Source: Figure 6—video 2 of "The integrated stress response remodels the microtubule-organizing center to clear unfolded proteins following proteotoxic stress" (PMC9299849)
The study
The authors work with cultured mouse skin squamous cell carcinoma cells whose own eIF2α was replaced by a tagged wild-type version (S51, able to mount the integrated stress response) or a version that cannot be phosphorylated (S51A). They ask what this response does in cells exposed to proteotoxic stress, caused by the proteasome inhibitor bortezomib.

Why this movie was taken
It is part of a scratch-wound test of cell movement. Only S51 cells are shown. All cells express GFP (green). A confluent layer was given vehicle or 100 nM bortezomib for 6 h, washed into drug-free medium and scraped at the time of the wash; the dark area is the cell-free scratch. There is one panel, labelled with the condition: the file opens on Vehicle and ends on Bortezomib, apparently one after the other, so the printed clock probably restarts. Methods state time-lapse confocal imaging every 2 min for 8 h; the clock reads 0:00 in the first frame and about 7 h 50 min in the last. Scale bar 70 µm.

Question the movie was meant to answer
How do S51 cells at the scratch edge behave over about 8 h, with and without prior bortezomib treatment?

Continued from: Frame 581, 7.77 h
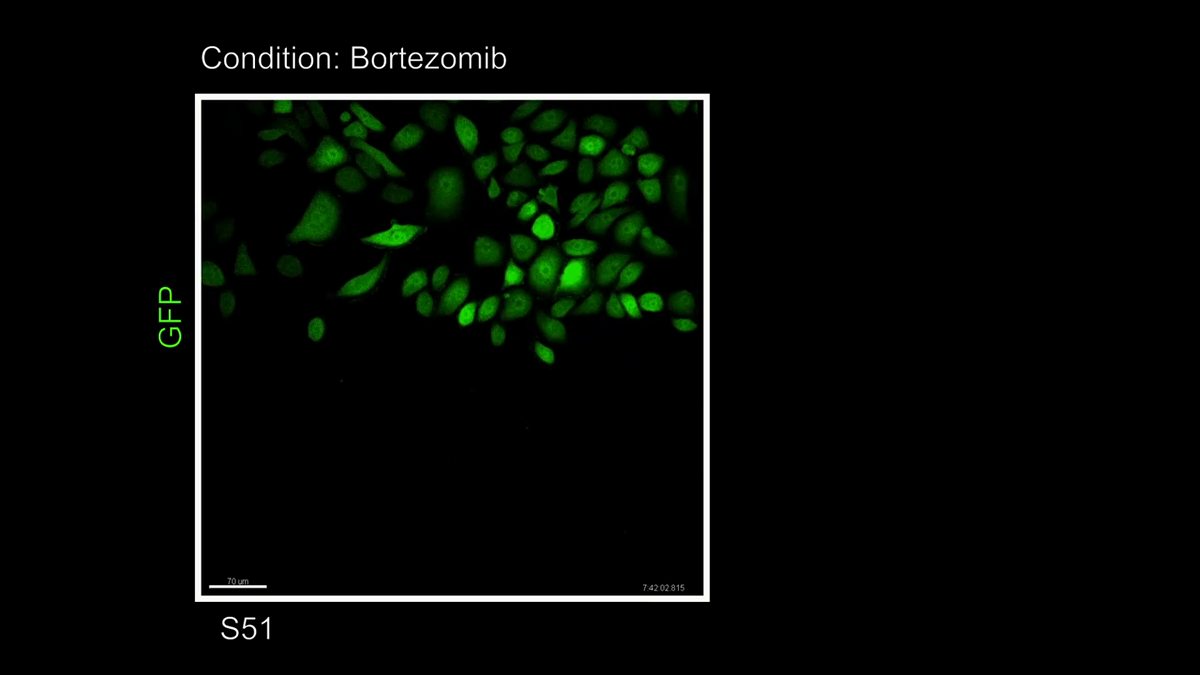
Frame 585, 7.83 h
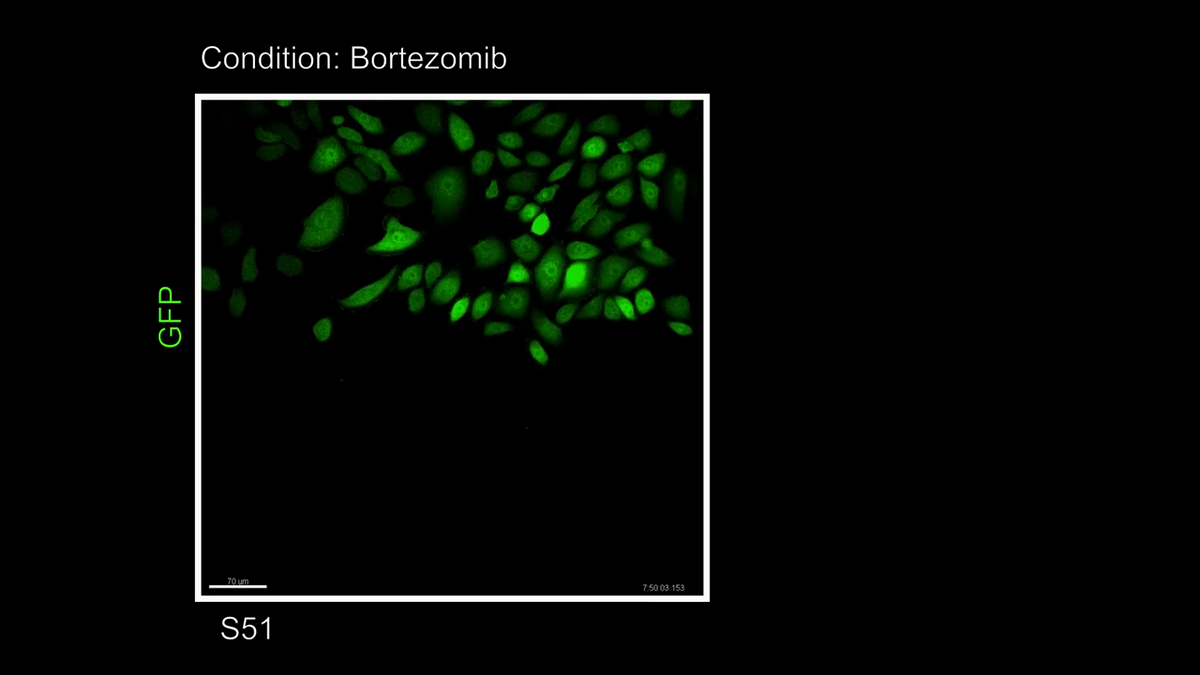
The bortezomib-treated S51 cells are still crawling 7.8 h after washout, as recording nears its end, but the band again fails to gain ground. Over 8 min the tip cell shifts about 8 µm, almost entirely sideways. The cell behind it swings its long axis from pointing into the gap to lying along it and draws back, so its polarity is unstable. The very bright row cell lengthens again while moving some 12 µm sideways and back, continuing its spreading-retraction cycle. On the lagging flank, the spindle lengthens toward the band and nearly touches it.

Behind the front, a bright rounded cell loses roughly a third of its outline and becomes angular. This could be early apoptosis, but renewed attachment or retraction is as plausible after so short a time.

S51 cells thus retain motility after proteasome inhibition, despite some deaths. Compared with vehicle, their early advance was strong, but later movement turned sideways and fewer cells escaped far. Without S51A cells, none of this can be credited to eIF2α phosphorylation.

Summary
S51 carcinoma cells border an empty scratch and invade it by crawling, probably by Rac-driven lamellipodia too thin for GFP to show, while weak contacts form and dissolve. In vehicle, the margin lags about half an hour, then the sheet advances unevenly at roughly 10-20 µm per hour. Single cells begin to leave it between about 4 and 5 h, reaching 110-180 µm of travel by 6:00. Streams and partnerships then form and break up, and by 7:24 the farthest visible escapee lies nearly 300 µm beyond the original edge. Several cells near the edge also divide after 5 h, and one daughter soon joins the escapees. Motility continues to 7:58.

Bortezomib-pretreated cells begin as a looser layer. Some collapse within about 5 min and later break up, probably by apoptosis. The survivors crawl within the first 2 h, and from about 2 to 4.5 h much of the front advances together at roughly 30-55 µm per hour. From about 4 to 5 h, leaders begin to turn sideways or retreat while followers catch up. By 7:50 the cells form a fuller, nearly continuous front, still moving but hardly deeper. I recognised no division among them. GFP reports cell shape and position, not eIF2α phosphorylation or ATF4.

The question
S51 cells at the edge move into the scratch in both conditions, so 6 h of bortezomib does not abolish their migration over the next 8 h. Vehicle cells advance as a sheet and then shed far-travelling escapees (0:00 against 7:24). Treated cells advance early as a loose group (3:08), then rearrange and fill in behind a slowly moving front: the foremost cell gains only about 15-20 µm between 5:42 and 7:50.

The movie answers the question clearly for persistence of movement, but only partly for how much bortezomib changes it, because it shows one field per condition with different starting density and edges. On its own it cannot show that eIF2α phosphorylation sustains movement. The study's companion movie of S51A cells (Figure 6—video 3) helps: vehicle-treated S51A cells advance, but after bortezomib their margin gains only about 10 µm in nearly 8 h and many cells bleb. That fits a need for the phosphorylation switch, again from one field per condition, and extra death there could contribute.

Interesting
1. Treated cells lose inward direction without losing motility. Contact-driven repolarisation, free space at the sides or incomplete polarity recovery could explain this. I am fairly sure of the behaviour in this field, unsure of the cause. Track speed and persistence separately across many fields matched for density, with a Rac or actin reporter.

2. Treated cells spread and elongate late. Clearly elongated cells rise from about one in five or fewer at 3:08 to about two in five by 7:20, close to the vehicle level, and the typical footprint grows by about a third. Adhesions may be recovering, although crowding or growth without division could contribute. Full proteasome recovery is unlikely by then: in myeloma lines only 11-26% of chymotrypsin-like activity returned within 6 h of removing 100 nM bortezomib (PMC3584083). Measure shape, paxillin and E-cadherin alongside a proteasome-activity probe, with and without translation inhibition.

3. Neighbouring treated cells differ in fate: some collapse and fragment while others crawl past. Unequal protein damage or stress signalling could decide this. Apoptosis is likely from shape and speed, but scraping damage is possible for early deaths. Combine a live caspase reporter with an ATF4 reporter, in S51 and S51A cells, near and far from the scratch.

